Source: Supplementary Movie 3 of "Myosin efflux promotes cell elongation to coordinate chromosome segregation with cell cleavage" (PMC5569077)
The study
The authors film dividing neuroblasts (neural stem cells) in dissected, slightly squashed brains of third-instar Drosophila larvae. These cells divide asymmetrically into a large neuroblast and a small ganglion mother cell. The study asks how myosin and cell shape behave during division, with normal chromosomes or with long trailing chromatid arms.

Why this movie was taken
It tests the role of Pebble (Pbl), the activator (RhoGEF) of Rho1. The cell is a pbl mutant with reduced Pbl activity and has trailing chromatids, made either with a compound chromosome or by cutting DNA with the enzyme I-CreI (which one is not stated for this movie). Left: maximum projection of H2Az::mRFP (chromatin, red) and Sqh::GFP (myosin II regulatory light chain, grey). Right: transmitted light (DIC). The printed clock (min:s) runs from 00:00 to 15:00, about 20 s per frame; in the matching figure 0:00 is anaphase onset. No scale is given for the movie.

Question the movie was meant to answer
When Pbl activity is reduced and trailing chromatids are present, where is myosin over time, and what happens to the shape of the cell and its daughters?

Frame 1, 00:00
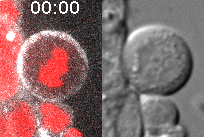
This larval neuroblast is rounded for mitosis and sits at or just before anaphase onset, its cortex under tension but not yet patterned for cleavage. Sqh::GFP marks myosin II around the whole periphery, with no equatorial band. The signal is stronger along the side facing the brain tissue and the adjoining free surface, and weaker toward the small neighbouring cells, which are probably earlier progeny; myosin in touching cells may add to the contact signal. H2Az::mRFP shows one compact, irregular chromatin mass, so the sister sets have not visibly separated and no trailing arms can be seen. In DIC the cell is nearly spherical, without a furrow.

In normal neuroblasts, myosin clears from the apical pole, then the basal pole, and gathers in a basally shifted furrow that cuts off a small ganglion mother cell. Pbl drives this by activating Rho1 at the equator, which promotes myosin activation through Rho kinase and actin assembly through formin. Long chromatid arms that linger at the cleavage plane must also be cleared before the ring closes, and cell elongation could help. Lowering Pbl activity tests whether Rho1 signalling supplies the myosin for that shape change, and whether the remaining activity can still complete division.

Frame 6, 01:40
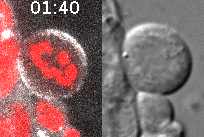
The neuroblast has entered anaphase, and its cortex is breaking symmetry: myosin is leaving one pole and persisting along the cell's flanks. The compact chromatin, first elongated like a metaphase plate, opens into a ring by 00:40 and then draws out at right angles to that plate, toward the brain-side shoulder and the opposite free side. H2Az::mRFP still spans the midzone between the two sets as a continuous strand plus a separate lump, probably the trailing chromatid arms. Sqh::GFP thins at the brain-side pole from about 01:00 and is almost gone there by 01:40, leaving two arcs beside the midzone. The opposite pole is also weak, but it started dim, so its clearing is less certain.

In normal neuroblasts the apical pole clears first, so the brain-side pole is probably apical. Reduced Pbl has therefore not blocked this early polar clearing, which polarity cues can drive. DIC shows no furrow or clear elongation, so the remaining flank myosin has not yet produced visible constriction.

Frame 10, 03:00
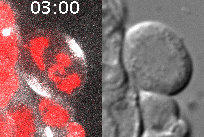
The neuroblast has gathered its myosin into a cleavage zone despite reduced Pbl. The two long Sqh::GFP arcs shorten from both ends and brighten, becoming compact patches on opposite flanks by 03:00, most likely a ring cut edge-on. The faint rim at the free-side pole has now faded too, so the opposite-pole clearing left uncertain earlier is supported; this pole is probably basal. Residual Pbl probably activates enough Rho1 to hold myosin at the equator, while cortical flow from the clearing poles may add to it; these images cannot separate the two.

The ring is only beginning to affect shape: DIC shows the free flank flattening beside the myosin patch and the cell becoming slightly egg-shaped, without an inward furrow. The chromatid sets continue to separate, and the strand from the brain-side set is no longer visibly continuous by 03:00. Lagging chromatin still lies between the patches, mostly linked to the free-side set, so it remains in the path of closure.

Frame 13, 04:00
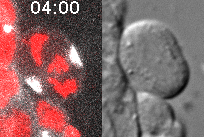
The neuroblast is concentrating its contractile ring, and the ring is now pressing on cell shape. The two Sqh::GFP patches become shorter, thicker and denser, so reduced Pbl still supports myosin accumulation, probably through residual Rho1 activation and inward flow along the cortex. The ring also begins to pivot, by about ten degrees, as the free-flank patch moves basally. Constriction lags: the ring's span narrows by under a tenth, and DIC shows both flanks straightening and the free-side end narrowing, but no indented furrow. By 03:20 a wild-type neuroblast with trailing arms from the same study is already pinched by a broad myosin band, so this ring is more compact and later. Low Pbl may limit the actin assembly or myosin activity needed for ingression, but another pbl mutant closes its ring at normal speed (PMC10238489), so one slow cell does not settle the cause.

The lagging chromatin is being resolved. Its broad link to the free-side set thins and is a gap by 03:40, leaving a separate mass in the midzone and a short arm still pointing back from the free-side set. These are probably trailing sister arms parting, so the midzone mass may belong to the brain-side set rather than the free-side set, as the earlier link suggested. Thin DNA threads could persist undetected, and chromatin still occupies the cleavage zone.

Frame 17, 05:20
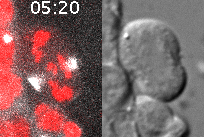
The neuroblast has turned myosin accumulation into furrowing, so the remaining Pbl activity still supports ingression at this stage. DIC shows a shallow notch beside the free-flank myosin patch by 04:40, which deepens by 05:20 as the brain-side flank also pinches in. The Sqh::GFP patches draw closer together, and the free-flank patch becomes rounder and shifts toward the smaller, probably basal lobe while the brain-side patch barely moves. The ring is therefore pivoting as it tightens rather than sliding basally as a whole; its centre keeps about the same distance from the basal pole. The cell lengthens only slightly. Myosin stays in the ring, whereas in wild-type neuroblasts some of it flows out over both daughters' cortex soon after furrowing starts, a spread that another pbl mutant lacks (PMC10238489). This ring may therefore already be showing the effect of low Pbl.

The midzone chromatin loosens into a small lump and an elongated strand running past the free-flank myosin. These are probably separate trailing arms being pulled or uncoiled. The brain-side set also keeps a tail pointing toward the midzone. The strand appears to cross the cleavage plane, although projection could overlay different depths, so constriction has begun before the arms have cleared.

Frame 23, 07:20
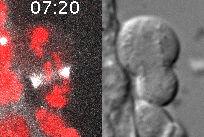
The neuroblast's ring is now cleaving it into unequal lobes, so residual Pbl can still drive substantial ingression. The two Sqh::GFP patches close steadily by about a quarter, mostly because the free-flank patch moves inward and basally, making the ring less tilted. A faint haze between the patches by 07:00 is probably the rest of the ring. DIC shows both flanks indenting and the smaller, probable ganglion mother cell rounding away from the adjacent tissue.

The free-flank strand divides near the ring: its basal fragment draws into the free-side set, while a thin piece stays on the brain side. The midzone lump stretches into a strand still lying between the patches, so chromatin clearance remains incomplete. Meanwhile the cell lengthens only modestly, and no myosin enrichment appears on either daughter's cortex. Earlier work found extra elongation in neuroblasts with long arms; reduced Rho1 signalling may limit that response here while sparing the ring.

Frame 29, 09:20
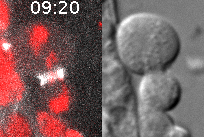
The neuroblast's ring keeps closing, so reduced Pbl activity has supported a nearly complete furrow. Sqh::GFP patches draw together steadily, narrowing the ring by about a third, and the earlier haze between them brightens into a continuous bar from about 08:00. This is probably the near and far sides of the ring seen edge-on, with myosin becoming denser as the circumference shrinks. DIC shows the lobes reduced to a short neck, with the large daughter nearly spherical and the probable ganglion mother cell rounding up beyond it.

Chromatin is clearing unevenly. The free-side set draws its arm in and compacts, leaving only a faint tail toward the ring. The brain-side fragments shorten into a small lump near the neck, but H2Az::mRFP still overlaps the myosin bar, so some arm is probably trapped at the closing plane, although projection could superimpose it.

The dividing cell lengthens by somewhat under a tenth, and neither daughter cortex gains visible myosin. Furrow closure and daughter rounding could account for this modest stretch without broad cortical contraction.

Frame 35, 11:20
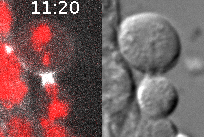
The neuroblast's ring closes to a compact knot, so reduced Pbl activity has carried constriction almost to the end. The two Sqh::GFP patches converge steadily and merge by about 10:40, and by 11:20 the ring spans roughly half its width at 09:20 and about a quarter of its width at 03:00. DIC shows the neck narrowing and the probable ganglion mother cell becoming almost spherical, but cannot show whether the daughters' cytoplasm has separated.

Chromatin that overlapped the ring now emerges on the ganglion mother cell side and links with that daughter's set by 11:00. This weakens the earlier suggestion that the midzone mass belonged to the brain-side set. A small fragment remains on the neuroblast side, apart from the knot, so no arm is clearly cut or trapped, though a thin thread could still cross.

The pair lengthens slightly as the smaller daughter rounds and moves outward. Neither daughter's free cortex rises above its cytoplasm in Sqh::GFP. In wild-type neuroblasts, even with normal chromosomes, polar myosin peaks when the furrow is about four-fifths closed (PMC10238489), so its absence this late is the clearest defect in this cell. The one possible exception is a faint myosin streak from 11:00 on the tissue side of the knot, either neuroblast cortex or adjoining tissue.

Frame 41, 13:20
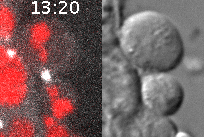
The neuroblast has finished visible constriction and is probably maturing the closed ring into a midbody-like remnant. The Sqh::GFP knot shrinks progressively, from a broad block with side projections to a small rounded focus. Reduced Pbl activity has therefore carried the ring to apparent closure, although neither channel shows whether the cytoplasm is sealed.

Chromatin is retreating from the cleavage site: the neuroblast-side fragment draws close to its main set and nearly touches it by 13:20, while the ganglion mother cell's arm draws away from the knot and a gap opens. This further argues against a trapped arm, though a fine thread could escape detection.

Myosin along the brain-side flank next to the knot is brightest at about 11:40–12:20, then fades to almost nothing by 13:20. It follows the neuroblast's edge and comes when polar myosin would normally be near its peak, so it may be a weak, one-sided spread from the ring, but the adjoining cell could contribute. No broad cortical enrichment or further elongation follows. Instead, the daughters settle against each other with a broader, flatter contact, as cleavage tension probably relaxes, and from about 12:40 the neuroblast's outer free flank begins to flatten.

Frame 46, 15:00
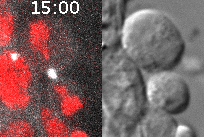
The daughters have entered a quiet phase after constriction, with the spent ring persisting as a stable, probably midbody-like remnant. The Sqh::GFP focus keeps roughly its size and brightness, becoming only slightly more oblong. The pair stays in contact without marked lengthening, and the ganglion mother cell's small outward shift is partly shared by the adjoining tissue. The ganglion mother cell stays rounded, but the neuroblast's outer free flank flattens further and meets the lower flank at a blunt corner. Only a diffuse Sqh::GFP haze, barely above cytoplasm, lies under the flattened side, so local contraction is possible but unproven, and softening or spreading of the cell would fit too.

The trailing chromatin is being folded into each daughter's mass slowly. The neuroblast's fragment fuses with its main set into a continuous tapered tail by about 14:40. The ganglion mother cell keeps a lobe pointing at the remnant, with a clear gap between, so both arms have probably cleared.

Across the movie, low Pbl activity still supported a closed ring and unequal daughters. What is missing is the myosin that normally leaves the ring for both daughters' cortex, which wild-type cells with trailing arms organise into broad lateral rings that squeeze and lengthen them (PMC10238489). That fits Pbl driving the spread rather than the ring, although a single cell cannot prove it.

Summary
This larval neuroblast clears myosin from its poles and uses an equatorial ring to split into a large neuroblast and a small, probable ganglion mother cell. Normally Pbl activates Rho1 to build that ring. Sqh::GFP surrounds the cell at 00:00, leaves the brain-side, probably apical pole by 01:40 and the opposite pole by 03:00, and forms two flank patches, a ring seen edge-on. Indentation appears only around 04:40. The ring pivots as it tightens, cleaves unequal lobes by 07:20, merges into a knot by about 10:40 and shrinks to a small focus by 13:20, probably a midbody-like remnant.

Lagging chromatin, probably trailing arms, occupies the cleavage zone while the ring closes. Most emerges on either side by 11:20, and by 15:00 a neuroblast tail and a ganglion mother cell lobe flank the remnant. Apparent closure does not prove that the cytoplasm is sealed.

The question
With reduced Pbl activity, myosin goes from the whole cortex (00:00) to flank patches (03:00), a tightening ring (07:20), a knot (11:20) and a persistent focus (15:00). It stays in the ring: neither daughter's free cortex shows a clear myosin rim after furrowing, and only a faint, one-sided streak appears near the knot at about 11:00–13:00. In wild-type cells of the same study, with or without trailing arms, myosin flows from the ring over both daughters' cortex; the long-armed cell also contracts in lateral bands and stretches to roughly twice its starting diameter. This cell reaches about 1.5 times, as expected for two round daughters in contact, and shows no lateral constriction. So the movie supports Pbl being needed for myosin's outward spread and the extra elongation more than for the ring. A later study fits this: an allele lacking the Pbl-B isoform loses the spread but keeps a focused ring (PMC10238489). This cell's ring also closes several minutes later than those wild-type cells, but that allele alone does not slow closure, so the delay's cause is open. The movie shows one cell, without a length scale.

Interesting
The cleavage plane turns by about 30 degrees between 03:00 and 07:20: the free-flank patch travels much farther than the tissue-side patch, leaving the new daughter against the small neighbouring cells. Adhesion there may anchor one side of the furrow. I am confident of the unequal travel, but not its cause. Isolated neuroblasts, or laser cuts at the contact, would test this.

The chromatin clears the closing ring without the extra elongation. The arms may be short enough, or the ring slow enough, for the spindle to pull them through; a tail and a lobe still point at the remnant at 15:00, so a fine thread could remain. The shapes are clear, their cause uncertain. Arm-length measurements, lamin and sensitive DNA labels, with longer imaging, would help.

The brief myosin streak beside the knot could be residual Rho1 activity spreading from the ring, or myosin in the adjoining cell. My confidence is low. Labelling Sqh in the neuroblast clone alone, with a Rho1 sensor, would distinguish them.

